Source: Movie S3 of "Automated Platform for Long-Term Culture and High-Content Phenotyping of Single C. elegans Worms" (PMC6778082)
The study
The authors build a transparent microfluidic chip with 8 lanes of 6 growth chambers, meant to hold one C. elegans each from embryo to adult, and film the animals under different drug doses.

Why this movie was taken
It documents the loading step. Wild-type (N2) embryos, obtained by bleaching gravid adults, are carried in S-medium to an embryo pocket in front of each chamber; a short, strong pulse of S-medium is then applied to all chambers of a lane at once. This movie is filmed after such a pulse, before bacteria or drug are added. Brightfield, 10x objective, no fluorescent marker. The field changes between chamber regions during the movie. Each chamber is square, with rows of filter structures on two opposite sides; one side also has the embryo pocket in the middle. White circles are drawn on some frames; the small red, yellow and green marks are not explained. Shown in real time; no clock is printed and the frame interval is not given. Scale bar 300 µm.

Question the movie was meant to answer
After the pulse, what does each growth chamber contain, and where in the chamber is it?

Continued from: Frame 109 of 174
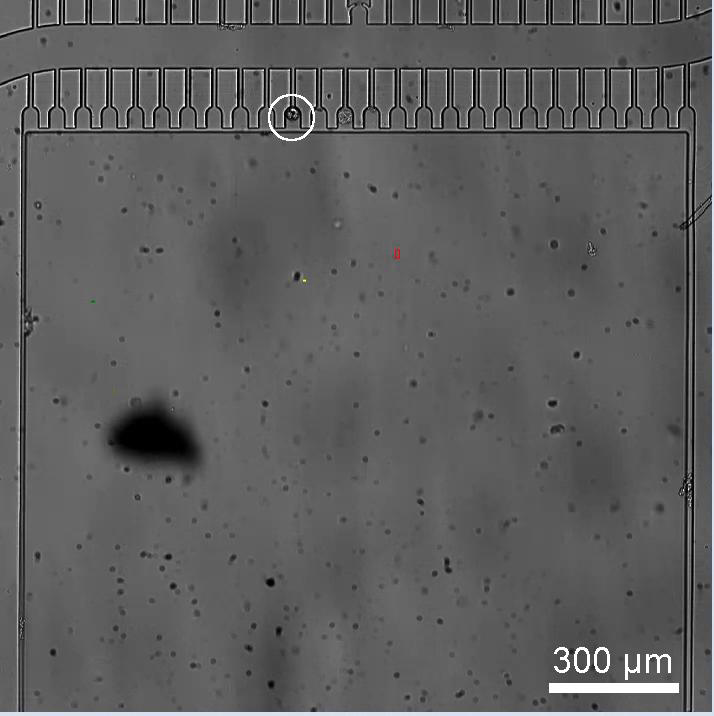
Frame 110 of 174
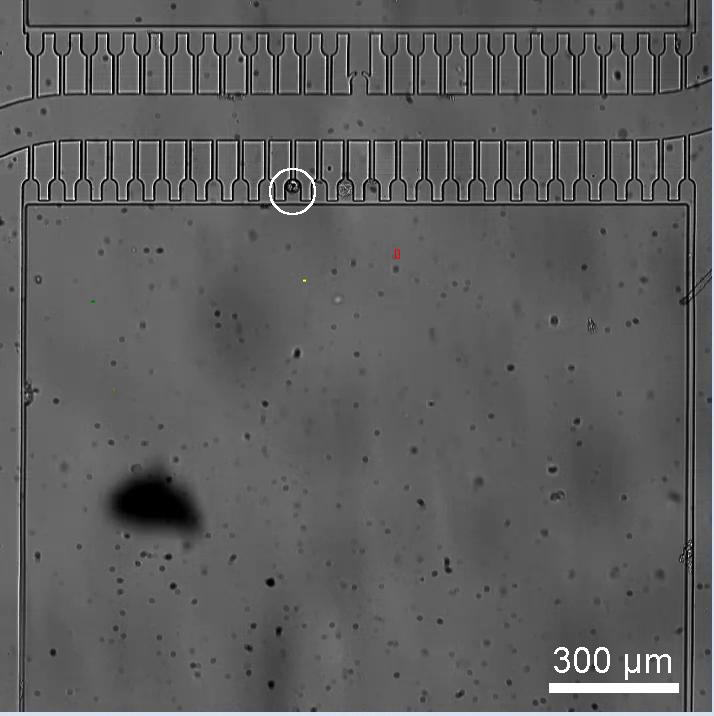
The pulse has probably emptied the fifth chamber's pocket too. As the field advances roughly 150 to 175 µm, the pocket comes fully into view and no egg-sized body remains in it, either at the channel end or where it opens toward the chamber. Release into the chamber is the likely reason, although a pocket that was never loaded would look the same. Only about 60 µm of the chamber's open floor is visible, with no clear egg or larva. The small clumps stay against the channel side of the inlet filter, so that row is probably holding back maternal debris too large to pass.

In the fourth chamber, the round candidate embryo and the paler granular body keep their slots and their spacing. Loose bodies move with the walls beside them, so there is still no sign of flow. The channel between the chambers contains no clear escaped egg. Neither hatching nor viability can be judged.

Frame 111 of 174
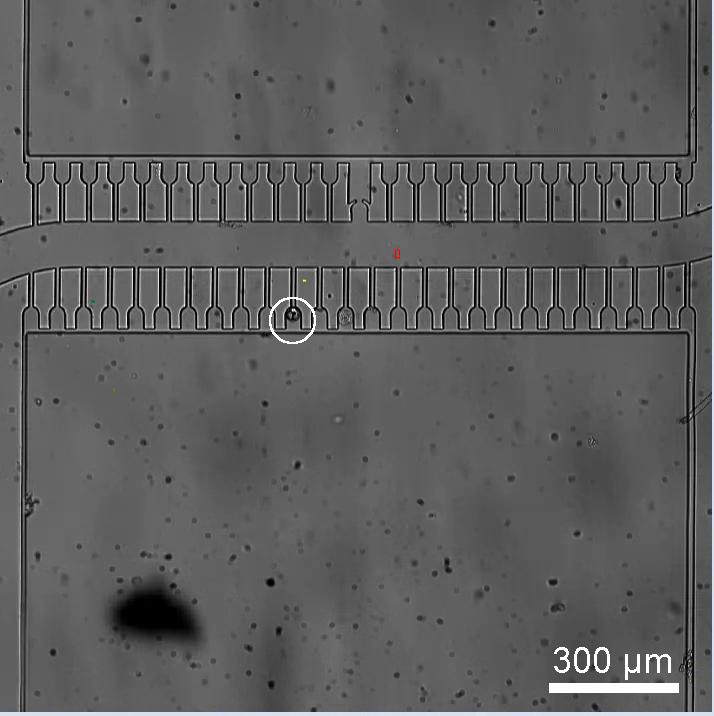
The fifth chamber shows no embryo yet. Its pocket is clear along its full length, consistent with release by the pulse, and the inner 360 µm or so of open floor, now exposed, holds no clear egg or larva. The only new candidate there is a faint, crinkled body about 20 to 30 µm across, roughly opposite the pocket but somewhat off its axis. It is too small and irregular for an intact egg, so it is probably a maternal fragment. If this embryo travelled like the earlier ones, it should lie at the outlet filter, still out of view.

In the fourth chamber, the round candidate embryo and the paler granular body remain trapped as the field advances roughly 255 to 295 µm. Both shift exactly with their slots, while the loose bodies keep step with the walls at their level. Flow is therefore still too weak to dislodge anything visibly. No hatching is seen, and no egg has escaped into the channel.

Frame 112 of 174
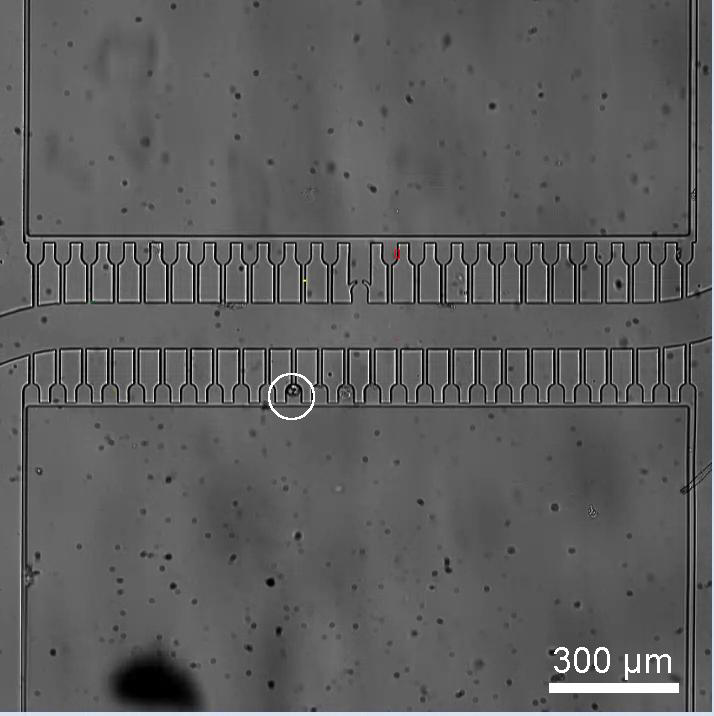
The fifth chamber's embryo is still unaccounted for. Its pocket remains empty, and the field advances about 165 to 185 µm, bringing the surveyed depth of open floor to roughly 545 µm without a clear egg or larva. If the chamber is square, about 1 mm is still hidden, including the outlet slots where the earlier embryos came to rest. A faint, blurred, ring-like shadow about 130 µm across enters, but it is far too large for an egg and is probably out-of-focus dirt.

In the fourth chamber, the embryo still fills the inner end of its slot. It looks round, with a dark rim and bright internal patches, which fits an egg seen end-on; a single field step cannot separate its internal movement from the field's. The paler granular body keeps its slot too. Loose bodies move with their nearby walls, so flow still appears negligible. No hatching or escaped egg is visible.

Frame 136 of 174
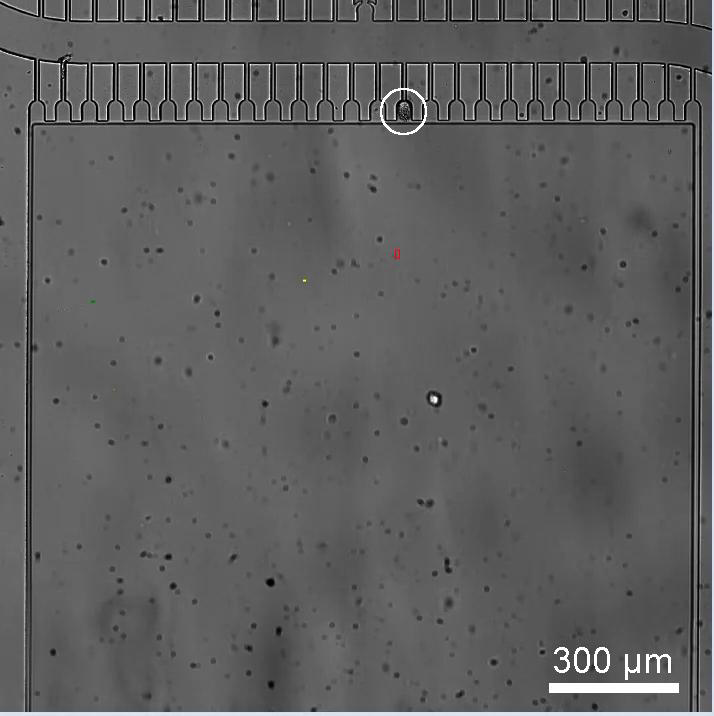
The fifth chamber did receive an embryo, and the pulse carried it about 1.5 mm across the open floor into the outlet filter. Its body is oval, granular and roughly 35 by 50 µm, and it sits end-on in the slot mouth with its long axis in view, unlike the fourth chamber's round profile. It lies about 90 µm from its pocket's axis, so the jet probably ran nearly straight, and the empty pocket is now best read as release rather than failed loading. While the field holds still, its interior shows no clear rearrangement like that in the fourth embryo, so it may be younger, or simply quiet over these few frames.

No second egg or larva appears anywhere on the open floor, which has now been seen in full. The one distinct loose object, a bright, dark-rimmed body about 35 µm across, lacks an egg's granular texture and is probably a small bubble or refractile debris. It keeps its distance from the embryo, so flow remains negligible, and the embryo neither leaves its slot nor hatches. The channel beyond holds no clear escaped egg, and the visible channel end of the sixth pocket looks empty.

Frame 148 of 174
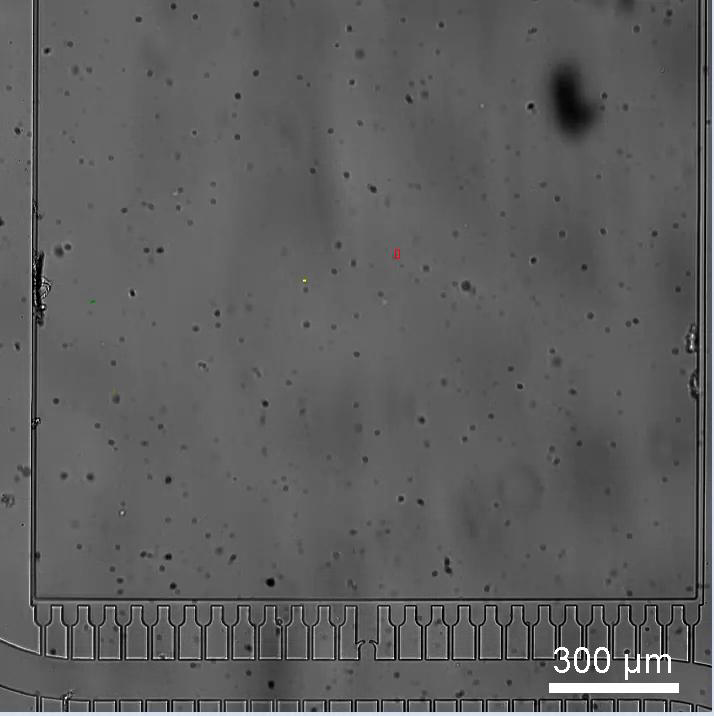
The sixth chamber shows no embryo yet, but its pocket is now fully in view and clear along its length, consistent with release by the pulse. About 1.4 mm of its open floor has passed through view without a clear egg or larva. If the chamber is square, roughly 150 µm remains hidden, including the outlet filter where the pulse left earlier embryos.

The jagged clumps on both side walls are probably maternal remains from the bleached preparation. A dark body of roughly 25 µm near mid-chamber is too small for an intact egg. The large blurred mass is also not an egg, and is probably dirt outside the focal plane, although it could conceal something beneath it.

The fifth embryo stayed in its slot until the moving field left it behind, without visible hatching. Loose bodies moved essentially with the chip, so flow remained too weak to dislodge it.

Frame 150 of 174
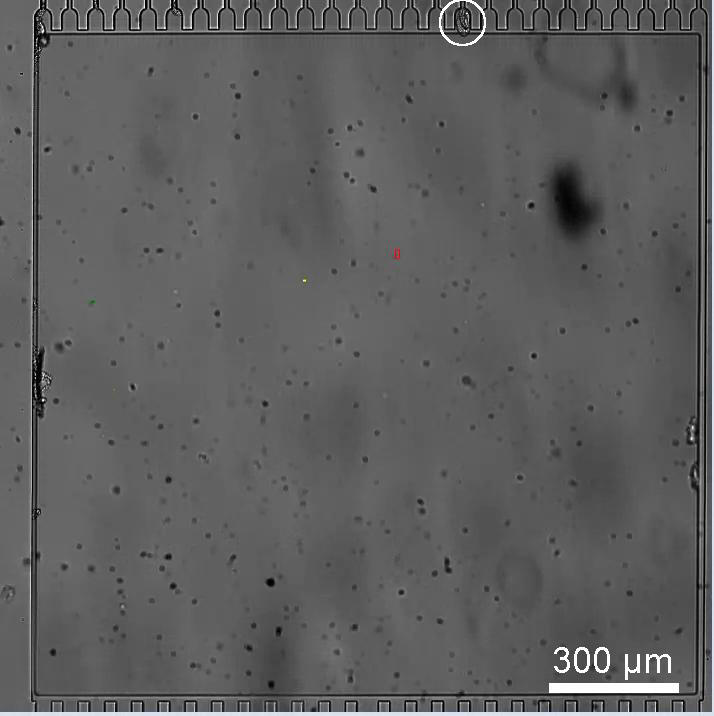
The sixth chamber did receive an embryo, and the pulse again carried it across the floor, about 1.5 mm, to the outlet filter. The last hidden strip now shows a granular oval, roughly 30 by 55 µm, end-on in the mouth of a slot. Its size and posture match the clearest earlier embryos, so the empty pocket is best read as release. Curved bands cross its interior, which suggests an elongated, folded body and so an older embryo than a ball of cells. The egg lies about 210 µm to one side of the pocket's axis, so flow spreading toward the many outlet slots probably deflected it from a straight jet.

No second clear egg or larva is visible. The smaller bodies in one corner and in another slot's neck are probably maternal debris, and a curved, blurred strand near the filter is probably an out-of-focus fibre. Loose bodies shift essentially with the walls, so flow remains weak.

All six chambers surveyed now hold a probable embryo at the outlet filter. Only the fourth has shown signs of movement so far, so the viability of the others remains unknown.

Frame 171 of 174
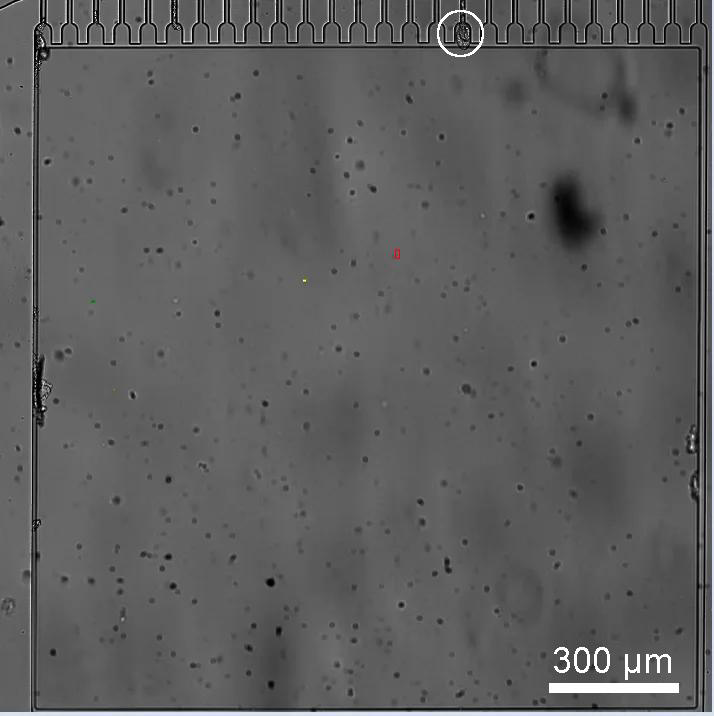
The sixth embryo is alive and moving inside its shell. After an initial shift of about 30 µm the field holds still, and the egg's outline stays fixed in its slot, but the curved bands within it bend, slide and change shape in almost every frame. Over 20 frames the internal pattern loses about half its resemblance, while nearby debris and wall clumps stay about 99% alike, so field motion or image noise cannot explain it. The bands look like a folded, elongated worm turning within the shell. In other work, the first muscle contractions come about 430 minutes after fertilization and hatching at roughly 800 minutes (PMC9448323), so this embryo is probably in the last hours before hatching. Its muscles therefore still work after bleaching, loading and the pulse.

The movement does not free it: the egg neither slips, turns nor returns to the open floor, because the worm pushes against its own shell. The fragment in another slot's neck and the clumps at the corner and along the walls do not move, so flow is probably negligible and cannot be stirring the embryo. No hatching is visible, and no second clear egg appears on the floor in view, although the blurred mass could still hide something.

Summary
Each C. elegans embryo is carried as a passive particle inside a protective eggshell and stays where the pulse leaves it, even if the animal inside can already move. Transport was over before filming; the paper's companion movie of the same lane shows eggs waiting in the pockets and then, after a push, five of them in the same slots as here. No clock is given, so times are frame numbers.

The survey found embryos in the outlet filters of six chambers in turn: the first and second by frame 22, third by 78, fourth at 96, fifth by 136 and sixth at 150. Five are granular ovals, roughly 30–35 by 50–55 µm, lying end-on in slot mouths. The fourth is round, about 30 µm across, as an egg seen end-on would be.

Each embryo held its slot while in view, and loose bodies did not drift, so flow had almost stopped. Yet the sixth embryo moved inside its fixed shell through frames 151–174: folded bands bent and slid while nearby debris stayed unchanged. It is alive and probably within hours of hatching, since contractions start about 430 minutes after fertilization and hatching comes near 800 (PMC9448323). The fourth showed weaker internal change at frames 98–107, so it is probably alive too. The other four showed no clear movement, which leaves their viability open. No hatching was seen.

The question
The movie answers it well for position: after the pulse, embryos lie in the outlet filter opposite the pocket, not on the open floor. Frames 22, 78–87, 136 and 150–171 show this for five chambers, each with one clear egg. In chamber four, the circled round body is probably the embryo: the companion movie shows a similar body left in the pocket after its push, with this slot still empty, so a further push probably moved it. The angular body now in that pocket (frames 87–95) is probably later debris. The other egg-like objects, in chamber two's corner slot, mid-chamber three and a second slot of chamber four, were already there before the filmed push, so they are not extra embryos from this loading. Dirt could still hide small objects, and the loading itself is not shown here.

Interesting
The embryos appear to differ in age. The sixth moves vigorously inside its shell while several show no movement, as expected if bleached mothers carried eggs of many stages. Larvae would then hatch hours apart and start any drug exposure at different ages. The movement is clear; the age spread is moderately likely, because quiet late embryos also exist. Filming every egg for several minutes, then timing each hatching, would test it.

The pocket squeezes the egg. In the paper's close-up release movie, the egg's leading end narrows to less than half the egg's width as it passes the pocket's jaws. Pulsed embryos may therefore feel a brief strong load, yet the sixth still moves afterwards. Harm to younger embryos is speculative. Compare cleavage timing, hatching rate and permeability-barrier dye exclusion in pulsed and unpulsed eggs of known stage.

Embryos stopped from about 30 to 210 µm off the pocket's axis, and the five clear ovals all lie to the same side of it. That hints at asymmetric flow, perhaps from the chip's tilt or channel pressures, rather than random scatter, but the fourth lies on the other side and the sample is small. Filming beads during the pulse in several lanes would test it.

